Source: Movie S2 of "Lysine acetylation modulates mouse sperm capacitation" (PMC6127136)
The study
The authors use deacetylase inhibitors (iDACs: Trichostatin A and Nicotinamide) to raise lysine acetylation of proteins in mouse sperm, and test what this does to events associated with capacitation, the maturation sperm need before they can fertilize an egg.

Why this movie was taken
It is one of five single-cell calcium recordings, each with a different treatment. Non-capacitated sperm from the cauda epididymis of C57BL/6 mice were loaded with the calcium dye Fluo3-AM and immobilized on laminin-coated coverslips in non-capacitating medium. Non-capacitating medium with iDACs was added about a minute after recording started (label "+ iDACs"), and the calcium ionophore A23187, 20 µM, at the end as a vitality control (label "+ IONO"). Single panel, confocal, 60x objective, recorded at 3 frames per second; the printed clock runs from 0 to about 602 s. False colour: blue is lowest and red is highest intracellular calcium. No scale bar is stated.

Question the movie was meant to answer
Does intracellular calcium in individual sperm change after the deacetylase inhibitors are added, and if so, when, where and in how many cells, compared with the ionophore?

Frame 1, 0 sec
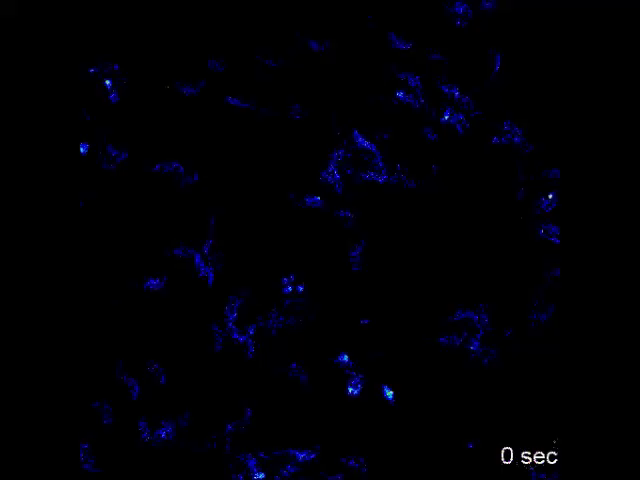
These are mouse sperm from the cauda epididymis, mature in form but not yet capacitated, held on laminin so that each cell can be followed. Each sperm has a hooked head capped by the acrosome, a mitochondria-packed midpiece and a long flagellum. From other work, resting sperm keep cytosolic calcium low by pumping it out, largely through PMCA4 in the flagellum. During capacitation, bicarbonate-driven cAMP/PKA signalling and alkalinization promote entry through CatSper channels in the principal piece, and the rise supports hyperactivation and readiness for acrosomal exocytosis.

The experiment asks whether blocking deacetylases can raise calcium without capacitating medium. Trichostatin A inhibits class I/II HDACs and nicotinamide inhibits sirtuins. Because sperm are essentially transcriptionally silent, any response within minutes probably comes from acetylation of existing proteins rather than new gene expression.

Before any addition, the population is at rest: Fluo3 is near the bottom of its scale in almost every cell, faintly tracing curved heads and some adjoining midpieces, while most of the flagella cannot be seen. A few cells hold small brighter foci, perhaps from locally higher calcium, compartmentalized dye or damage. Fluo3 is not ratiometric, so each cell is best judged against its own baseline.

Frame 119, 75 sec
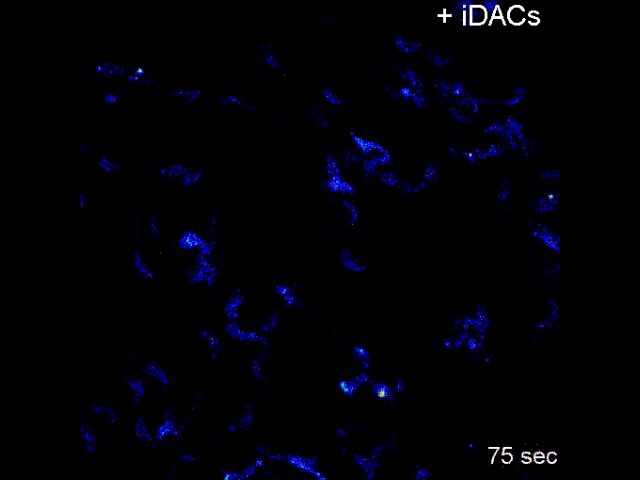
The sperm still hold calcium near resting levels after the inhibitors go in. The addition falls between 51 and 62 s, and by 75 s Fluo3 stays low in nearly every head and midpiece, with no rise shared across cells. The few bright foci were already there beforehand, so they are not drug responses. Some heads, such as the central pair, look modestly fuller, but this began before the addition and could reflect cells tilting or overlapping in the confocal plane.

The cells are alive and only loosely tethered: heads pivot and shift, and one joins its neighbours in a cluster, probably driven by flagellar beating.

The absence of an immediate jump suggests that adding medium does not by itself open calcium entry. A lag would also be plausible, since the inhibitors only block removal of acetyl groups; modified proteins must then accumulate before any channel or pump could be affected. This short window cannot exclude a later response.

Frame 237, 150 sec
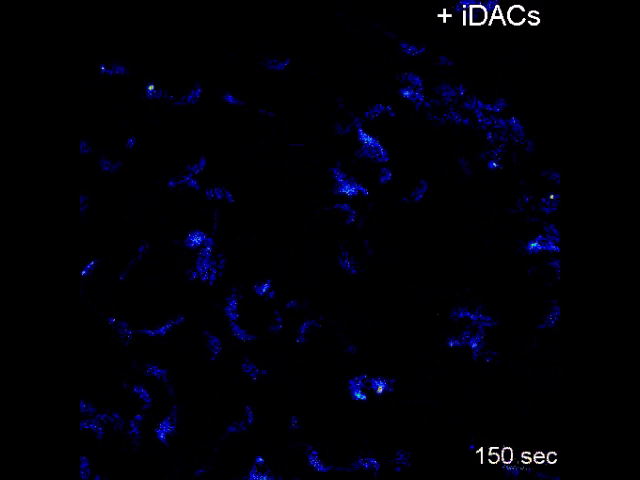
The sperm still hold calcium close to rest about 90 s after the inhibitors went in, so calcium removal is probably still matching the small basal leak. Fluo3 remains low in nearly all heads and midpieces, and no wave or synchronized rise crosses the population. The strongest foci are mostly the same ones, carried along as their cells pivot, which fits a stable pre-existing state in a few cells better than a drug response.

The one candidate for a change is a small group at the right margin, where a head region grows modestly brighter from about 125 s. This could be an early rise in a single cell, but cells are gathering and overlapping there, so it needs to persist to count.

Sperm keep shifting and some unattached cells pass through, so brief brightening at one place need not mean calcium entry. Any acetylation effect on calcium handling is therefore slower than this, or absent.

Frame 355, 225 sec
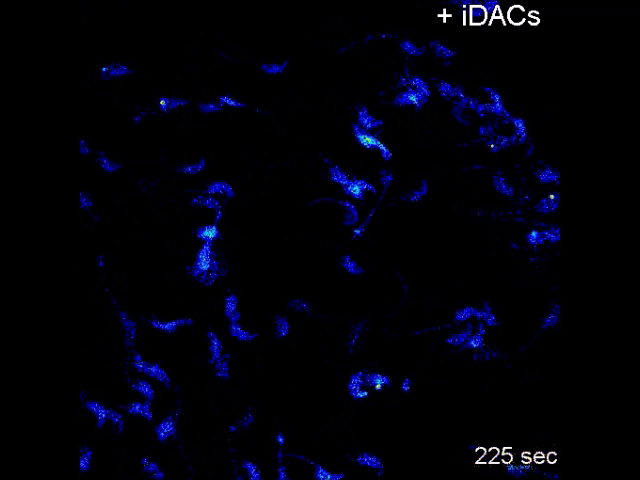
The sperm are beginning to accumulate calcium together, slowly and to different degrees, about two minutes after the inhibitors. Fluo3 is flat until about 170 s; it then climbs in most heads that can be followed, and by 225 s a typical head is at roughly 1.7 times its level at 150 s. An upper central sperm leads: from about 182 s it brightens and stays up, reaching mid-scale along its head. The clustered heads left of centre rise clearly by 213–225 s. Because rest was so dim, most heads still sit low on the scale, so this is a graded, shared climb, not a spike.

The lag and gradual slope fit a slight imbalance between entry and extrusion, perhaps as acetylated proteins build up and alter channels or pumps; the movie cannot say which. More flagella are now traceable, so calcium is probably rising there too. A focus shift or cells settling explains this less well, because the number of heads in view is steady and two old bright foci, at upper left and lower centre, show no matching sustained rise.

The right-margin group brightens along with the others, not ahead of them, so it no longer looks like a separate early responder.

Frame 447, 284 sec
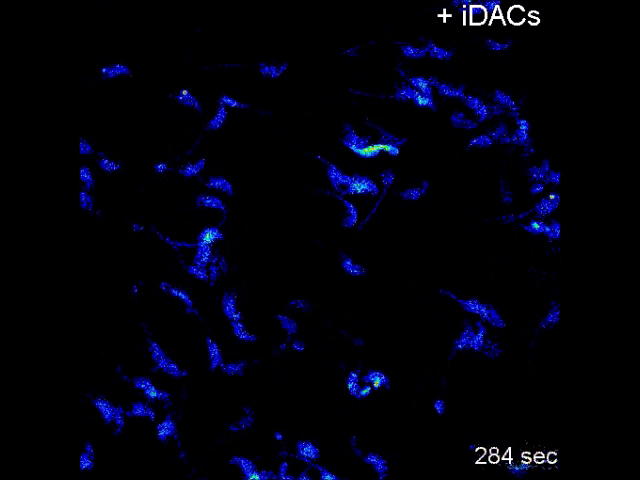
Calcium keeps climbing across most of the population, and one sperm climbs much further than the rest, so cells share a response but differ strongly in its size. A typical head now carries about twice its resting Fluo3, and more than half of the heads exceed that level, against about a third near 220 s. The scale hides much of this because the cells started so dim.

The upper central sperm carries on its earlier rise. Fluo3 strengthens mainly between 234 and 265 s, then stays high, spreading from one spot to a band along the head and its tapered extension. A rise sustained for over a minute suggests that entry or store release has outpaced extrusion, not a brief spike. The cell also pivots, and turning edge-on could concentrate dye signal in the optical section.

The curled cell or pair at lower centre brightens modestly with the others. Parts of the left-hand cluster and the cell just below the bright sperm have levelled off, so the cells do not rise in step. Altered calcium transport after acetylation could explain a shared slow climb; failing membrane integrity fits the single strong responder better than the whole population.

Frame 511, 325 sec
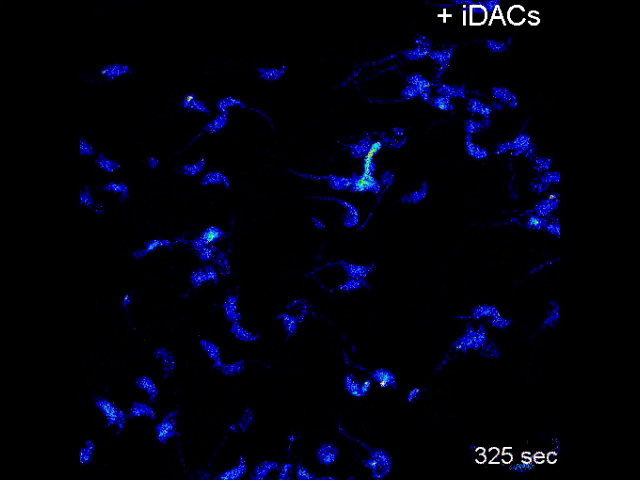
Calcium across the population is levelling off at a raised plateau, and the strongest responder has levelled off with it, which suggests that entry and extrusion have reached a new balance. A typical head now gains little more, holding a little over twice its resting Fluo3 more than four minutes after the inhibitors.

Between about 291 and 305 s the responder swings from lying across the field to pointing down onto its neighbour, and Fluo3 stays mid-scale or higher along its length. The swing is mostly in plane, so it does not rule out an edge-on head concentrating the dye. The signal is slender and longer than most neighbouring heads, so it may include midpiece as well as head. The brighter contact point with the cell below, clearest near 319 s, is probably overlap, not calcium passing between cells.

The lower central pair separates into two heads, one keeping its old bright focus. Heads still pivot and flagella change position, so the sperm remain motile at this raised calcium. The response is broad but mostly modest; only the intensity of the one responder is exceptional.

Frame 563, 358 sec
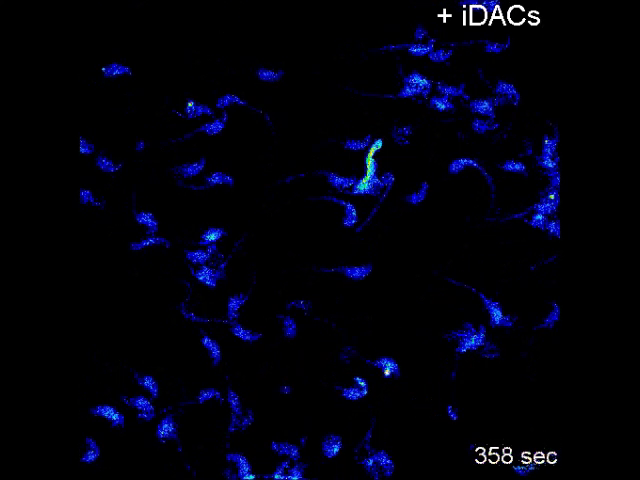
The population and its strongest responder both keep calcium raised, so the sperm are sustaining a new set point rather than recovering as they would after a transient. Five minutes after the inhibitors, most resident heads hold a little over twice their resting Fluo3, although they still look dim beside the responder. In the vehicle recording of the same series, heads stay close to rest for this long, which favours an inhibitor effect over slow settling or dye drift.

The responder stays mid-scale or higher along the cell for the whole interval, with only small fluctuations. The bright band also changes its curve slightly, which a rigid head should not do, so the raised calcium probably extends into the midpiece, although tilting could look similar.

To its right, one sperm pivots around its head, its flagellum swinging to the opposite side between 347 and 352 s and holding a wide arc. Its Fluo3 does not jump as it does so.

A cell near the top of the scale appears at the upper edge at 347 s and is gone by 352 s. It is probably an unattached sperm passing through, already loaded with calcium or damaged; without a baseline, it cannot count as a response.

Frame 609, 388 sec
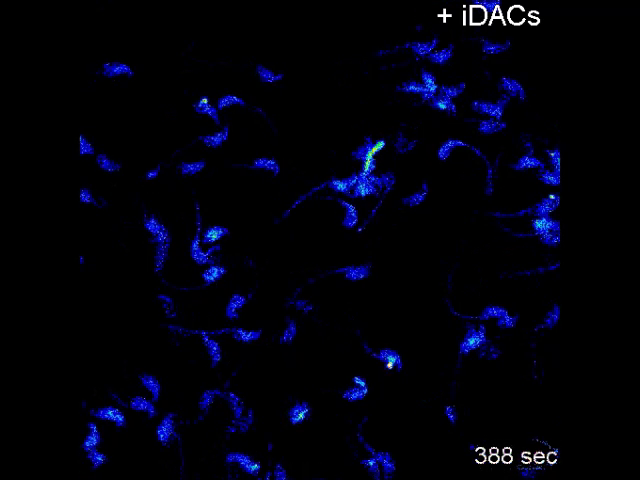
The sperm still hold their raised calcium, now about 200 s after the climb began, so entry or release continues to offset extrusion. Most heads stay at about twice their resting Fluo3 while they pivot and beat; the sperm to the right of the responder alternately straightens and bends its flagellum without a further rise.

The responder remains far above the others. Fluo3 stays mid-scale or higher along most of the cell, but the strongest zone lies near the upper end at 363 s and near the lower end at 378 s. The lower end is dimmer again by 388 s. The band flexes and sways while its upper tip stays nearly fixed, so these shifts probably reflect parts tilting through the optical section rather than a travelling calcium wave. The repeated bending strengthens the case that midpiece calcium is raised.

A compact head at lower centre shifts position and looks brighter at 383–388 s, but its signal has flickered during the move, so it is not yet a second strong responder.

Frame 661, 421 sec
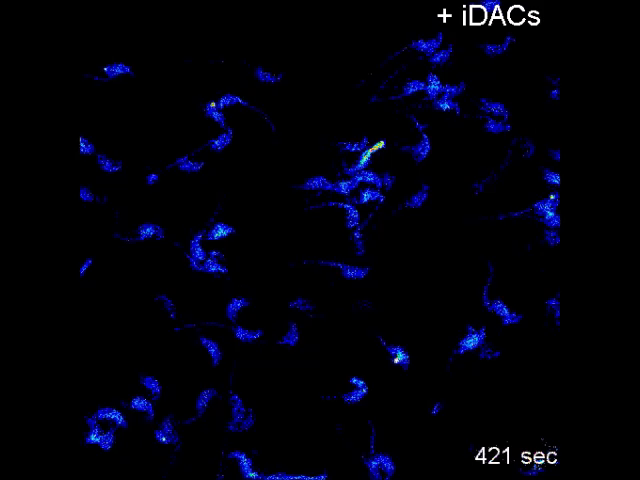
The sperm still keep calcium raised almost four minutes after their climb began, and the strongest responder stays well above the rest, so entry or release continues to match extrusion at a higher level. The responder's Fluo3 stays mid-scale or higher through every bend. By 421 s its upper part approaches the top of the scale while the lower part dims. The cell is also swinging to a more oblique position, so tilt could explain this last step.

The sperm to its right gives a useful comparison. It appears to reorient between 398 and 416 s, and its head looks slender and slightly brighter at 404–411 s, then returns to its dimmer level once it lies broadside. Turning alone can thus brighten a head, but here only briefly and far less than in the responder.

The compact lower-central head disappears between 404 and 411 s, probably by detaching or leaving focus, so it cannot be counted as a second strong responder. Another sperm joins the cluster below the responder without a clear rise. About six minutes after the inhibitors, most cells hold a steady plateau near twice rest while still moving; the slightly lower signal of the whole field fits fewer heads in focus more than recovery.

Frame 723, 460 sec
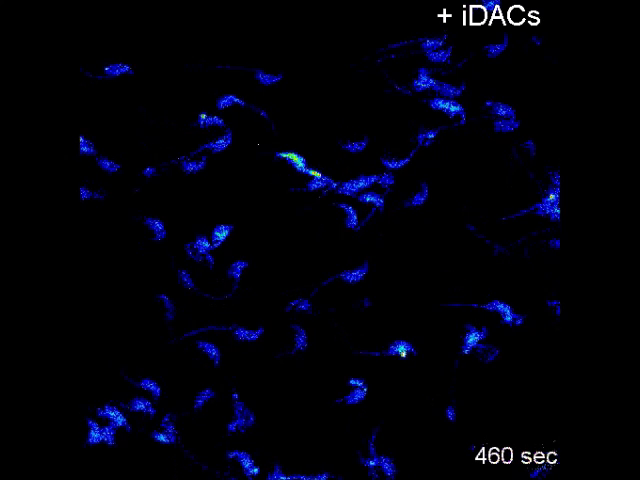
The strongest responder probably keeps its calcium raised in both head and midpiece, now about four and a half minutes after its rise began. Fluo3 stays high until 434 s, then the cell turns and from 441 to 454 s only a short bright segment remains beside a dimmer head. By 460 s the cell lies farther left, and a hook-tipped head at mid-scale is joined to a bright segment, most likely the midpiece. This is probably the same cell, though it moves far between the last two views. The dip and return coincide with turning, so focus or tilt explains them better than rapid extrusion and re-entry, and my suggestion that the signal was edging upward is not supported.

Its head, now recognizable in outline, is still far brighter than similarly oriented neighbours, which favours a real rise over edge-on viewing alone.

The other sperm swing their flagella and pivot at their smaller raised level, about twice their resting Fluo3. Brighter heads in the left-hand cluster only flicker. About 400 s after the inhibitors the shared response has neither grown nor clearly reversed.

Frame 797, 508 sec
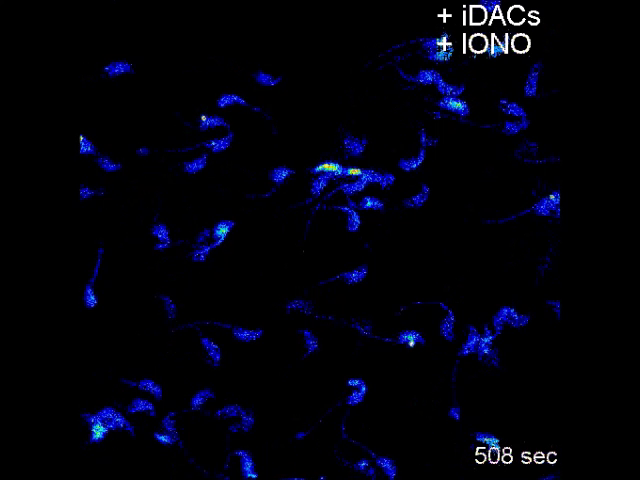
The ionophore has been added, but the sperm have not yet loaded beyond the plateau they already held. A23187 carries calcium across membranes without needing channels, so healthy, dye-loaded cells should eventually rise together. About 40 s after its label appears, at about 465 s, typical heads are unchanged at roughly twice their resting Fluo3. In the vehicle recording of the series the ionophore rise begins within about 15 s, so slow mixing into the dish probably explains the delay here. In other work A23187 quickly raises calcium and stops mouse sperm moving (PMC5024339), yet here flagella still change shape and one modestly loaded sperm travels up toward the responder between 485 and 508 s, so the effective dose has probably not reached the cells.

The responder keeps its high calcium in a hooked head and a separate midpiece segment with a dimmer neck between them in most views, even as it turns. This strengthens its identification at 460 s. Both parts touch the upper scale by 508 s, but similar peaks came earlier, so this is not yet an ionophore effect. The brightening in the lower-left cluster is too brief to count.

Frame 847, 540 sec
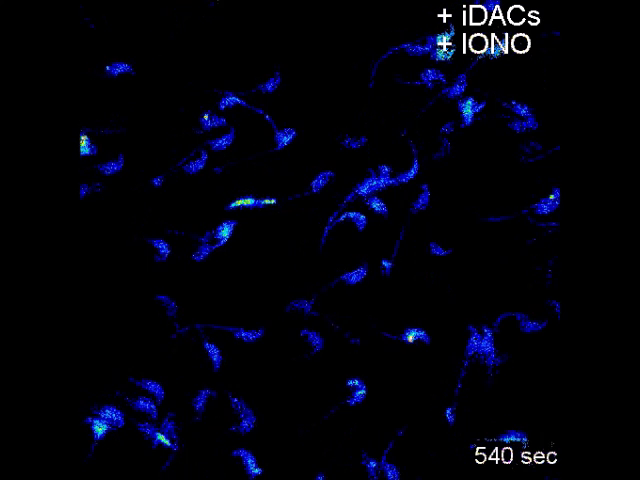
The sperm have not risen above their plateau more than 70 s after the ionophore label appeared, so A23187 has probably not reached an effective level around most cells; strong extrusion could also delay a rise. Typical heads stay near twice their resting Fluo3, and flagella still change position. By 540 s Fluo3 is brighter in a lower-left sperm and in one at the left edge. These could be first signs of ionophore entry, but they have not yet persisted.

The responder still holds high calcium, nearly six minutes after its rise began. Mostly after 523 s it travels left, wide head leading, while neighbours do not move with it; weak swimming or partial release from laminin could explain this. Its raised calcium therefore has not visibly fixed it in place. From 518 to 535 s the high signal runs continuously from head to midpiece, but by 537–540 s the dim neck is back as the cell turns. The neck therefore comes and goes with orientation, which suits focus or tilt better than a fixed calcium boundary.

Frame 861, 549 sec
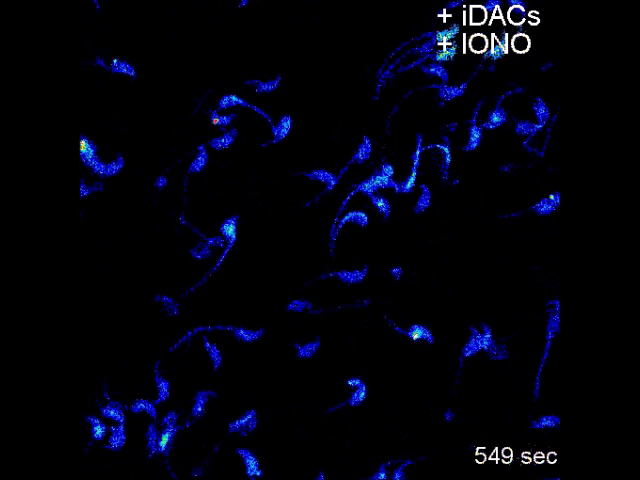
The ionophore is probably starting to act: from about 541 s, some 75–80 s after its label, Fluo3 summed over all the sperm begins to climb above the plateau and is about 15% higher by 549 s. Most heads still look only modestly bright and flagella continue to bend, so entry is only beginning to outrun extrusion.

The long-lived responder vanishes at 541 s, returns at 542–544 s still bright along head and midpiece, then is absent through 549 s. Even resting heads remain visible here, so extrusion alone would not erase it; it has probably lifted out of the optical section or swum off after losing its hold on laminin.

Of the two brightest candidates, the left-edge sperm stays bright, although cut off by the margin, while the lower-left one fades and returns as it turns. In the upper central cluster, a sperm with an upward-curving flagellum turns: its broad head disappears by 545–546 s and a slender segment with a bright base takes its place. That base could be its head seen edge-on, so this cell alone is weak evidence for entry, but more flagella become traceable across the field as well.

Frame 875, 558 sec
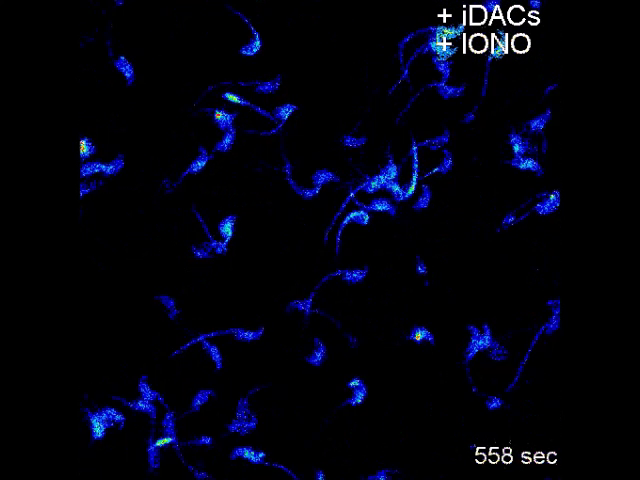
Calcium is now rising across the population more than 90 s after the ionophore label appeared. Fluo3 summed over the sperm is about a fifth to a quarter above its plateau, and previously faint flagella are becoming traceable along much of their length, as expected if A23187 lets calcium in everywhere. Most single heads gain little so far, and flagella keep sweeping into new curves, so the cells are loading gradually and are not arrested.

The slender segment in the upper central cluster stays brighter toward its base throughout. It may be an edge-on head with its midpiece, so its modest gain need not be local entry. The left-edge sperm also remains bright.

Two other cells, one at upper left and one at lower left, reach mid-scale or above by 556–558 s, but both narrow into slender profiles as they do. Heads turning edge-on could therefore explain much of their gain.

A slender, strongly loaded sperm crosses left of centre at 553–555 s and is gone by 556 s. Its broad head and short bright segment, close to where the lost responder was last seen, make it probably the same cell, still holding high calcium.

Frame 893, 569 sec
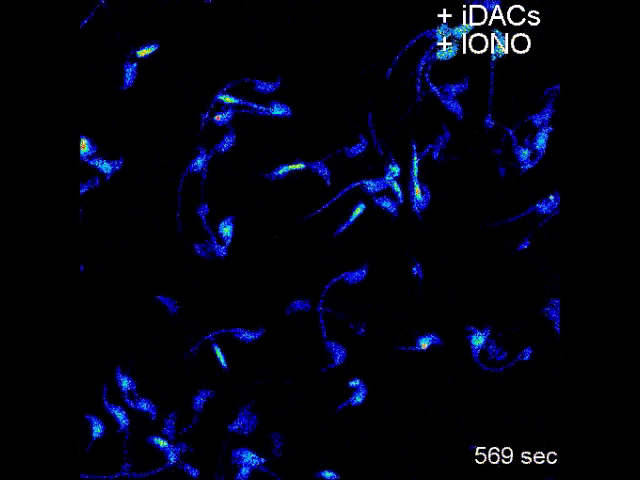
Calcium is rising in many sperm about 100 s after the ionophore label. Fluo3 summed over the field is now about a third above its plateau, with gains in many heads and along flagella, although most heads still sit in the lower part of the scale. Flagella keep bending, so A23187 is loading the population gradually without arresting it.

Several of the brightest cells are slender. The curved head below the upper central cluster changes little until about 566 s, then is narrow and much brighter at 568–569 s with its tail in the same place. A flat mouse sperm head turning edge-on puts more dye in the optical section, so this one cell is weak evidence for entry. A newly visible upper-left sperm brightens from 559 s and stays high from 565 s, but also narrows.

The slender segment in the cluster reaches its highest signal yet at its base. However, it straightens around 565 s and comes to lie across a neighbouring head, so overlap probably adds to the gradual rise.

A strongly loaded sperm appears left of centre by 562 s and stays through 569 s. Its broad part and short bright segment match the lost responder, so it is probably that cell still holding high calcium, though it was not followed without a break.

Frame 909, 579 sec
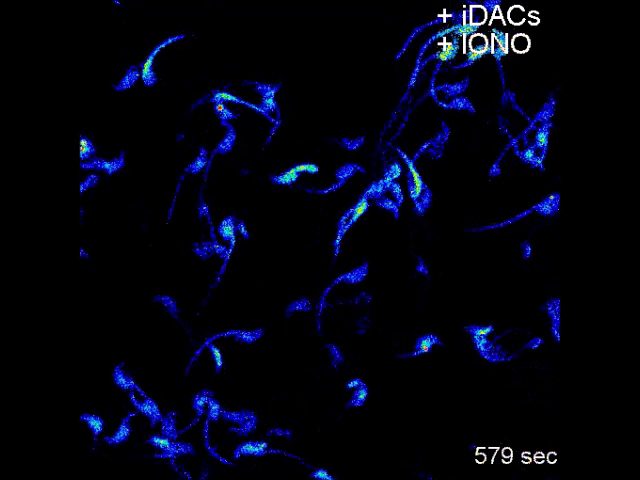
The ionophore response is still building about 110 s after the label: Fluo3 summed over the sperm is some 40–45% above its plateau, and flagella that were invisible at rest now show along much of their length. Most heads remain below mid-scale, and flagella continue to sweep into new positions, so the cells are loading without stopping.

In several cells the signal is high in the midpiece as well as the head. The upper-left sperm, which I read as possibly edge-on, now shows a tapering, curved tail brightest at its base, so orientation of the head no longer explains its gain. The slender upper central segment keeps a bright base as it bends away from straight, though it has not climbed further. Entry through the ionophore is the simplest cause, since in other work an ionophore raised calcium in head, midpiece and principal piece at once (PMC2775032); release from neck stores and dye held in mitochondria could add to it.

The loaded sperm left of centre flexes its bright segment beside its head, supporting raised midpiece signal, but dims slightly by 579 s. The slender head below the cluster also stays bright without climbing, until a neighbouring flagellum comes to lie along it. The crowded upper-right cells brighten from 577 s, in step with the general rise.

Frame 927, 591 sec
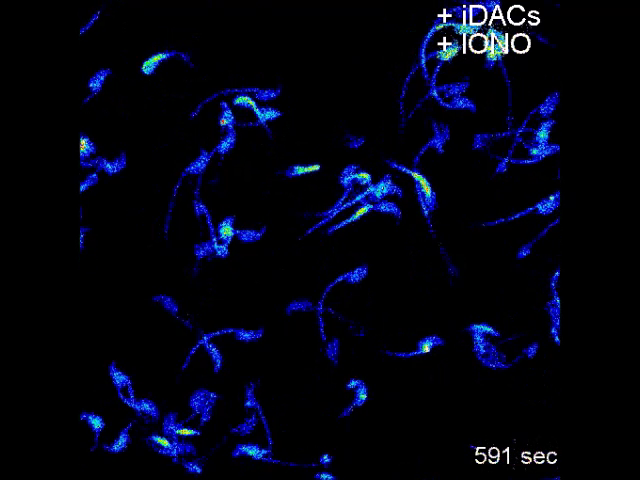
The sperm have gained about half again in total Fluo3 signal two minutes after the ionophore label, in heads, midpieces and flagella together, so A23187 is loading the population. The gain differs between cells and most heads are still below mid-scale. Flagella keep bending; the vehicle recording likewise shows flagella sweeping after ionophore, so movement does not mean that the ionophore failed.

The upper central slender segment stays bright through every view and touches the top of its scale from about 585 s with little change in shape, so part of its rise is probably real. The slender head below the cluster keeps its blunt bright end and tapers into a tail once the neighbouring flagellum swings away by 587 s. At 591 s its blunt end comes close to another sperm's hooked head, but it took the place of a curved head, so it is more likely that head seen edge-on than a midpiece joining the other cell.

The loaded sperm left of centre keeps a bright segment while its head fades, probably by tilting out of focus. The crowded upper-right cells stay bright, but overlap prevents counting them. The bright slivers at lower left are too brief to count.

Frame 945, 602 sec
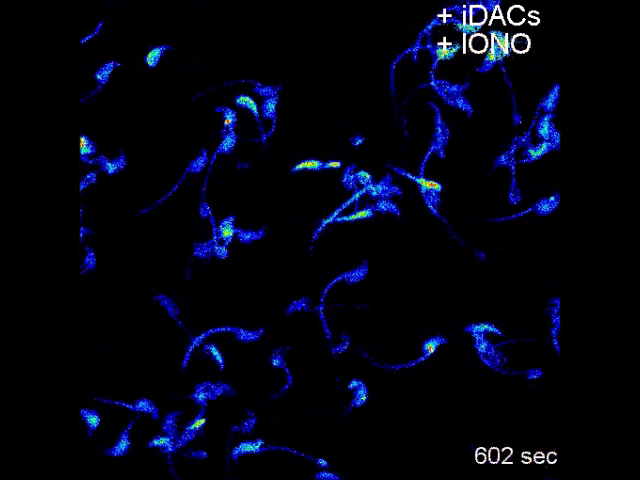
The sperm end the recording with a partial, shared ionophore load, about 135 s after the label. Fluo3 summed over the field has levelled off some 50% above the earlier plateau, more than half of the heads that can be followed have gained at least 30%, and many flagella are now visible. A typical head ends at a level similar to that in the vehicle recording after ionophore, so the control shows live, dye-loaded cells that had room to rise further. Flagella still beat, as they also do there; uneven delivery, extrusion or limited external calcium could explain the mild effect.

The brightest sperm stay bright. The upper central bright segment swings off the dimmer head beneath it from about 600 s and still nears the top of its scale, so overlap does not create the signal. Its blunt end is free, with a tail on the other side, so it is probably an edge-on head rather than a midpiece. The upper-left sperm turns broadside yet stays near mid-scale, favouring raised calcium over orientation alone. The loaded sperm left of centre regains its bright head, which fits its having tilted away.

Overall, calcium rose twice: a slow, shared climb starting about two minutes after the inhibitors, with one exceptional cell, and a second step after the ionophore.

